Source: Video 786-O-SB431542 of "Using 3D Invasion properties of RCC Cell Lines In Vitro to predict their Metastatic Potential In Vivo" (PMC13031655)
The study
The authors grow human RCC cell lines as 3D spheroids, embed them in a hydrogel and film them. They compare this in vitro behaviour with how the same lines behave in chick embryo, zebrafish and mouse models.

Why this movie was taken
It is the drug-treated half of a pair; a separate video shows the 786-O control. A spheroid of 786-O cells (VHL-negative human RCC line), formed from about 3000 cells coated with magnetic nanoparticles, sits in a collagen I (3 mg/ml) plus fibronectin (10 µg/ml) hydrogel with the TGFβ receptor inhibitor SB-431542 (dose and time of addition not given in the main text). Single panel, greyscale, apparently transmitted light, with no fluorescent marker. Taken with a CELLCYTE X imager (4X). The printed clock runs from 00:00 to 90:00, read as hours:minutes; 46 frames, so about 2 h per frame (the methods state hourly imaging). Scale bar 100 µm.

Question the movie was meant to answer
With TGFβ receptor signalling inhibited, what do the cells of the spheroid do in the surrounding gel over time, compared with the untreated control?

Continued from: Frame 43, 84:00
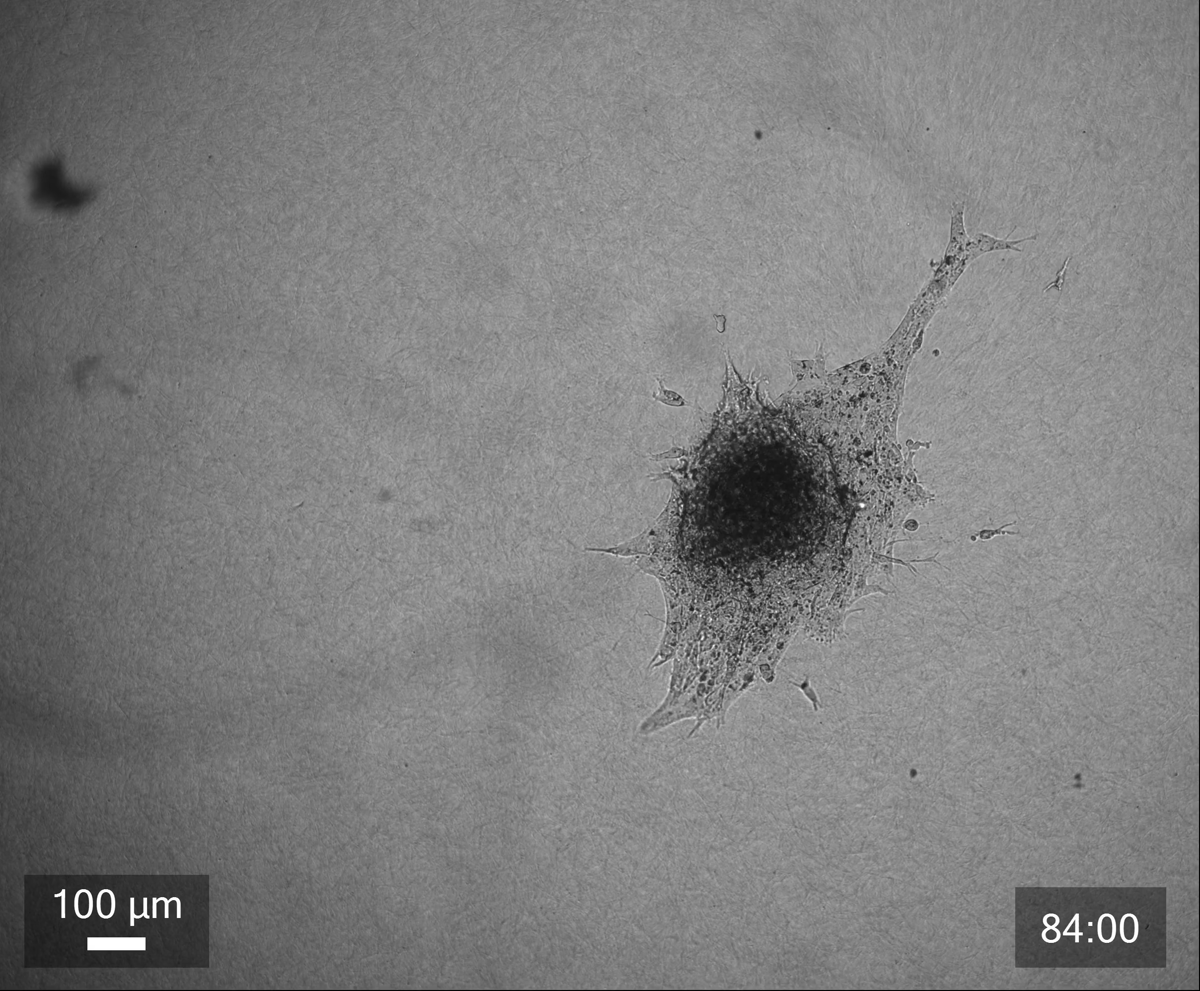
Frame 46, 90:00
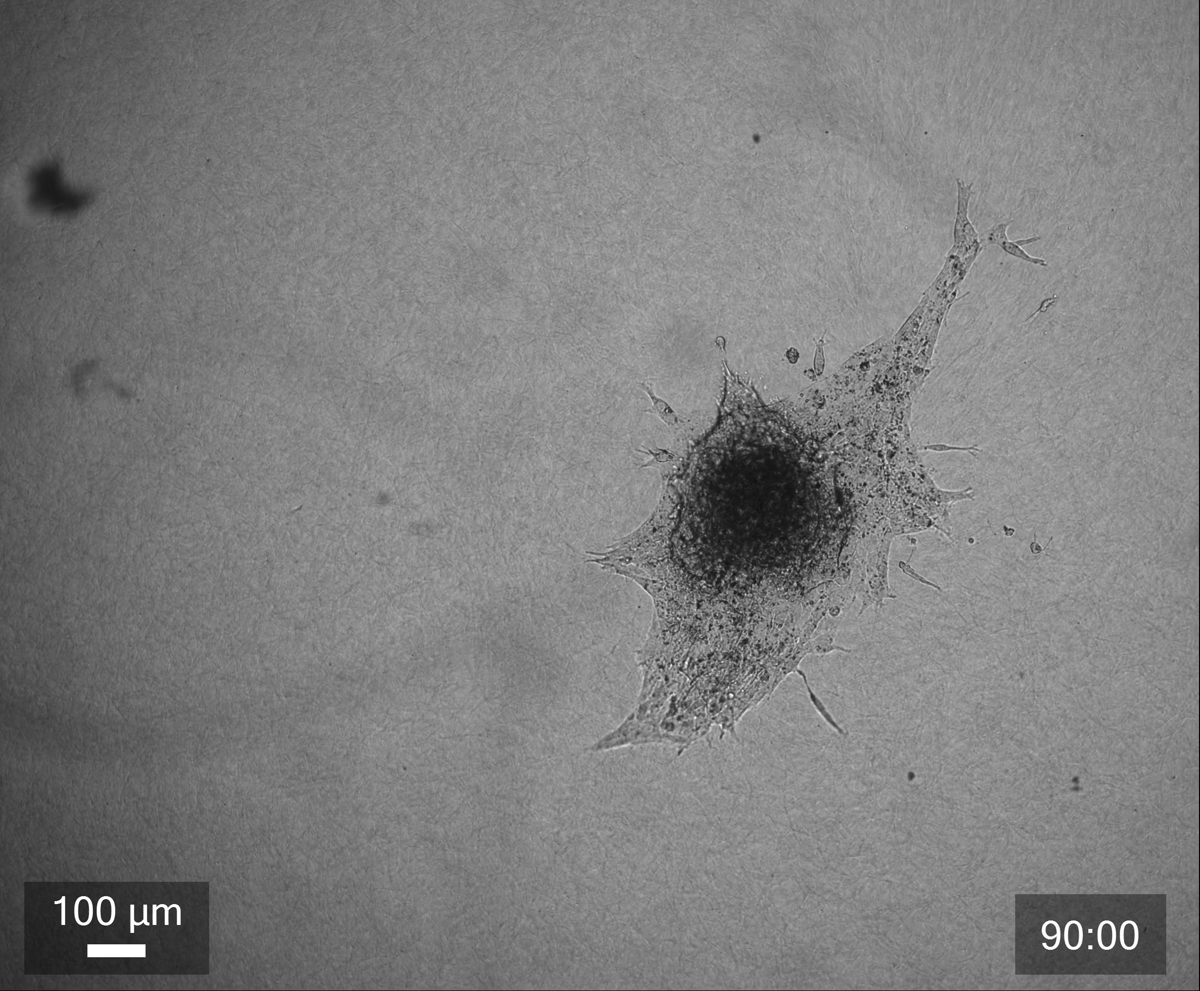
Under ALK5 inhibition, the 786-O cells end the movie still invading in both modes. The lead strand gives up its side tip, which stretches by 88:00 and by 90:00 is all but free as a branched body of one or two cells, with only a faint smear across a gap of about 15 µm. Its other tip advances about 45 µm. The lower sheet's tip gains roughly 85 µm, and on the formerly quiet flank a single process gives way to a broad wedge.

Another spindle leaves the shedding flank. Off the upper sheet, the square-edged extension resolves into a round body and a spindle, so it was probably separating cells rather than sheet respreading. Contact also re-forms: the free cell by the lower sheet stretches to about 140 µm, its tapered end touching the edge.

The outermost cell stretches outward, then retracts its outer end and moves back about 30 µm by 90:00. The forked cell off the shedding flank gives way to compact bodies, by division or fragmentation. The small body above the spheroid now sits on a thread from the rim, so "broken-off" was doubtful.

Blocking the receptor thus permits invasion; only the control can show whether it alters it.

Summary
The 786-O cells invade by linked steps: rim cells extend processes that probably grip collagen and fibronectin, leading cells pull, and followers stay attached or release. With ALK5 inhibited, the compact ball first smooths its surface (00:00–06:00), then pushes out slender processes (12:00–22:00). Most long ones retract by 26:00 and outgrowth renews by 30:00. From 36:00 a granular sheet spreads below the core, and by 42:00 an elongated cell has left one flank. Three detached bodies lie off that flank at 54:00. The upper wedge becomes a connected strand, creeping at about 11 µm/h until 60:00 and then at 30–40 µm/h until 68:00. It reaches about 330 µm from the core at 64:00, 500 µm at 72:00 and roughly 550 µm at 90:00. The quiet flank forms a wedge by 78:00 and releases a cell by 84:00. The opaque core shrinks gradually, from about 230 µm to about 180 µm, probably because cells flow outward and it thins. Some free cells migrate, some stall and some rejoin the sheet.

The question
With TGFβ receptor signalling inhibited, the 786-O cells still invade, mainly as connected sheets and a long strand, and also as single spindle cells. Next to the paper's paired untreated spheroid, they start later and stay more together. The control already has a wedge about 175 µm long at 22:00 and a strand of about 360 µm at 26:00, sheds its tip by 28:00 to 30:00, and by 90:00 has broken into many separate streams and single cells around a smaller core (about 160 µm); the treated spheroid reaches comparable lengths only after 60:00. This fits less dispersal under the inhibitor, and in other cells blocking TGFBR1 favours collective invasion (Twist1-driven state, PMC5058688). The evidence is weak, however. Another untreated 786-O film by the same authors begins outgrowth only at about 30–40 h, so the lag alone lies within untreated variation, though that spheroid too later scatters. In the RCC7 pair the difference runs the other way: the treated spheroid sheds many single cells while its control spreads as sheets. Each condition is one spheroid per film, and nothing here confirms that SMAD2/3 phosphorylation was blocked.

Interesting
1. The two largest outgrowths end almost exactly opposite each other at 90:00, along one axis. Pre-existing fibre orientation could guide the strand: at 00:00 the fibres on its side are the most aligned near the spheroid, and lie within about 20° of its later path. The lower sheet does not follow its local, weakly aligned fibres, so guidance cannot explain both. Confidence is low with one spheroid. Reflection imaging of collagen before invasion, or deliberately aligned gels, would test it.

2. The sheets look thin and flat, with concave edges between anchored points from 54:00. Cells might be spreading along a gel interface rather than through the 3D mesh, which would alter what "invasion" means here. Thin granular sheets also appear in the untreated films, so flatness is not a drug effect. Confidence is moderate for flatness, low for an interface. Confocal z-stacks with labelled membranes and collagen would show it, and protease inhibition would test whether matrix must be cleared.

3. Free cells apparently rejoin the sheet (one by 66:00), so detachment seems reversible. Retained cadherin contacts under ALK5 inhibition could explain this. Confidence is moderate, since overlap could mimic rejoining. Nuclear tracking with N- and E-cadherin imaging, with and without inhibitor, would test it.

